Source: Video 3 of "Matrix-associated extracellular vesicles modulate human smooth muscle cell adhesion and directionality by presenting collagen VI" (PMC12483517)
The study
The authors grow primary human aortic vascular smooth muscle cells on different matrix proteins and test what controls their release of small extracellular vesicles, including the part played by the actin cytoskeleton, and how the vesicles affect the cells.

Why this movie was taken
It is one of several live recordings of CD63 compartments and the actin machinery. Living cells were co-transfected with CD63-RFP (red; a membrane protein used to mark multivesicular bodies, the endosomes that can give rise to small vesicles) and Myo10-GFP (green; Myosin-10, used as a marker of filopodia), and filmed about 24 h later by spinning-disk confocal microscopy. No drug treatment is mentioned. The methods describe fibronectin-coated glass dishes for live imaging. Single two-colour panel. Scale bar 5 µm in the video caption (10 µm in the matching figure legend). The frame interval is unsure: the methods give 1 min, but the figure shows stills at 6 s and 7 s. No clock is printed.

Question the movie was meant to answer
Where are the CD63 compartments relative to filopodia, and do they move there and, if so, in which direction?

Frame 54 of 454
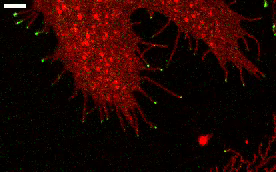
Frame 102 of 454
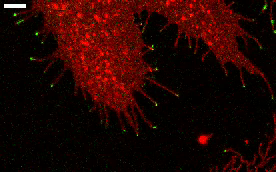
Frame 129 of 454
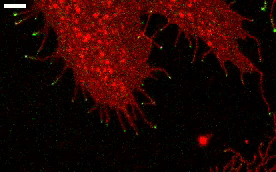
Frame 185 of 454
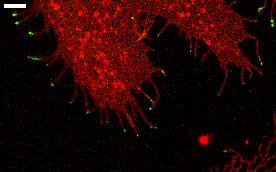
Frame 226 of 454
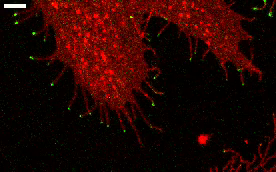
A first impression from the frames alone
Filopodia bend with a consistent handedness: most clear hooks and curls turn clockwise, read from base to tip. Seen in frames: traced from base to tip, most strongly bent filopodia turn the same way. On the larger lobe's cleft side, shafts pointing into the cleft bend toward the lobe end (129, 168, 185, 219, 421). On the opposite flank, shafts pointing away bend toward the upper part of the lobe (13, 271-309, 451). On the smaller lobe, the outer filopodium loops toward that lobe's tip (193-206), and the downward shaft bends toward the larger lobe (193, 425-438). Bends on opposite flanks point in opposite image directions, so uniform flow, stage drift or a common attractant cannot easily explain them. A rotational bias in the shafts could. Established: actin filaments are helical, formins and some myosins can generate torque, and handed rotation of filopodia has been described in neuronal growth cones. Inference: torque twists the shaft, and a held tip or drag turns the twist into a hook of one sense. There are exceptions: the upper cleft shaft bends the other way around 421, and the longest lobe-end filopodium bends either way. This was judged by eye from still images, so selection bias is possible. It adds a testable pattern to the notes' 'reversible loss of grip'.

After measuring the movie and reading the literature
Strongly hooked filopodia mostly curl clockwise in one cell
In one filmed smooth muscle cell, 8 of the 9 filopodia sites that hooked hard curled clockwise from base to tip, but moderate bends went both ways about equally, and one cell with no twist measurement and unknown image orientation cannot show a cause.

Filopodia are stiff, actin-filled fingers, yet those of this smooth muscle cell repeatedly bend and hook. The first reader saw most clear hooks turn clockwise from base to tip and proposed torque in the shafts.

What this movie cannot test comes first: it has no z-stack, no perturbation, one cell, and no record of whether the camera image is mirrored. The mechanism is untested.

What is seen: I removed repeated frames (121 distinct images) and traced separable filopodia by program. Beyond 60 degrees there are 78 clockwise and 11 counter-clockwise traces. Mirrored images reverse the bias, synthetic hooks of both signs are found equally, and it survives threshold changes. It is not a tracing artefact.

But the same hooks recur in many images. Counted as sites, 8 of 9 strong hooks are clockwise (p=0.04, uncorrected, cut-off chosen after seeing the data), and all eight follow visible bent shafts. Below that strength the pattern fades: 13 against 6 at 40 degrees, 17 against 15 track extremes beyond 30, and track means 37 against 22 (p=0.07, Wilcoxon p=0.17). Dropping the six most hooked tracks leaves 59 against 60 beyond 40 degrees. Real counter-clockwise bends of 55-58 degrees sit just under the cut-off. Long filopodia are more biased (128 against 43) than short ones (122 against 122).

Clockwise track means occur on the left flank and the cleft side of the larger lobe, although cleft-side extremes split 2 against 2. The bases do not rotate as a set (1.9 degrees in total) while tips wander, so the bend probably arises in the shaft or tip (inference).

Only Video 4 has other usable filopodia. Seven traces bend gently, 3 clockwise and 4 counter-clockwise, with no hooks. It neither repeats the bias nor excludes it for hooks.

Known work makes torque plausible. Filopodia elsewhere rotate with a preferred handedness that depends partly on myosin V and Myo10 (PMC8960877), and growth-cone filopodia rotate as a right-handed screw (PMC5736583). Known work also makes chance plausible: Myo10 filopodia re-extend sharply to either side (PMC5651867).

The source passages and figures read use this movie for vesicle transport and do not mention handedness.

Judgement: a real clockwise excess of strong hooks in this recording, most likely a few persistent hooks (60%), with handed torque possible (25%). The deciding test is signed curvature per filopodium in many cells with known orientation, with and without Myo10.

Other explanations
1. Chiral shaft torque biases the hooks (about 25%). For: filopodia of several cell types rotate with a preferred handedness, made slower and more random by depleting Myo10 or myosin V (PMC8960877); this cell overexpresses Myo10; CW hooks lie on opposite flanks; net shaft sweep 27 CW vs 14 CCW tracks, although that could be the same few hooks forming. Against: one cell, real CCW bends, weak track-level effect, no bias in Video 4's 7 gentle bends. A bend in 2D is not a measure of axial rotation, and the microscope's left-right orientation is unknown. Untested.
2. Anatomy, neighbour contact or matrix guidance (about 10%). For: several hooks lie by crossings or neighbours. Against: left-flank and cleft-side hooks point opposite ways along the lobe. Matrix was not imaged.
3. Flow, drift, lobe translation or lobe rotation (about 3%). Translation or flow would give opposite senses on opposite flanks (inference); the base set does not rotate.
4. Tracing artefact (about 2%). Mirrored and synthetic controls exclude it; crossings corrupt a few tracks of both signs.

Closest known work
Nearest: PMC8960877 (opened, passages read). Filopodia of HEK293T, MCF7, stem and other cells twist, bend and coil; of 68 tips 51% rotate counterclockwise seen from the tip, 9% clockwise, 40% unclear; depleting myosin Va/Vb or Myo10 slows rotation, and myosin depletion makes handedness more random. Same: bent shafts with a handed bias and a Myo10 role. Differs: 3D rotation of tips, not the sense of 2D hooks; not smooth muscle.
PMC5736583 (opened, passages read): right-screw rotation of growth-cone filopodia and clockwise signed curvature of neurites on 2D. Same: signed-curvature measure with a clockwise bias. Differs: neurons, several cultures.
PMC5651867 (opened, passages read): EGFP-myosin X filopodia change direction sharply, to left and right (n=85). Same: kinked Myo10 filopodia. Differs: both senses, no bias claimed in the passages read.
PMC9922260 (abstract only): actin regulators set single-cell chirality; hooks not mentioned.
Left as new: only the one-sided sense of strong 2D hooks in one Myo10-overexpressing smooth muscle cell (8 of 9 sites).

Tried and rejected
Image-level counts as independent evidence: rejected as pseudoreplicated. Tracing bias: rejected by mirrored and synthetic controls. Uniform drift or flow: unlikely, bias on both flanks. Rotation of the lobe: base set rotates 1.9 deg in total, clockwise on screen; the earlier principal-axis measure (36.7 to 16.2 deg) points to counter-clockwise turning but was set aside because the cropped lobe is not elongated enough for a stable axis. Frame interval: not resolved from Fig. 2F, so no rates are given.

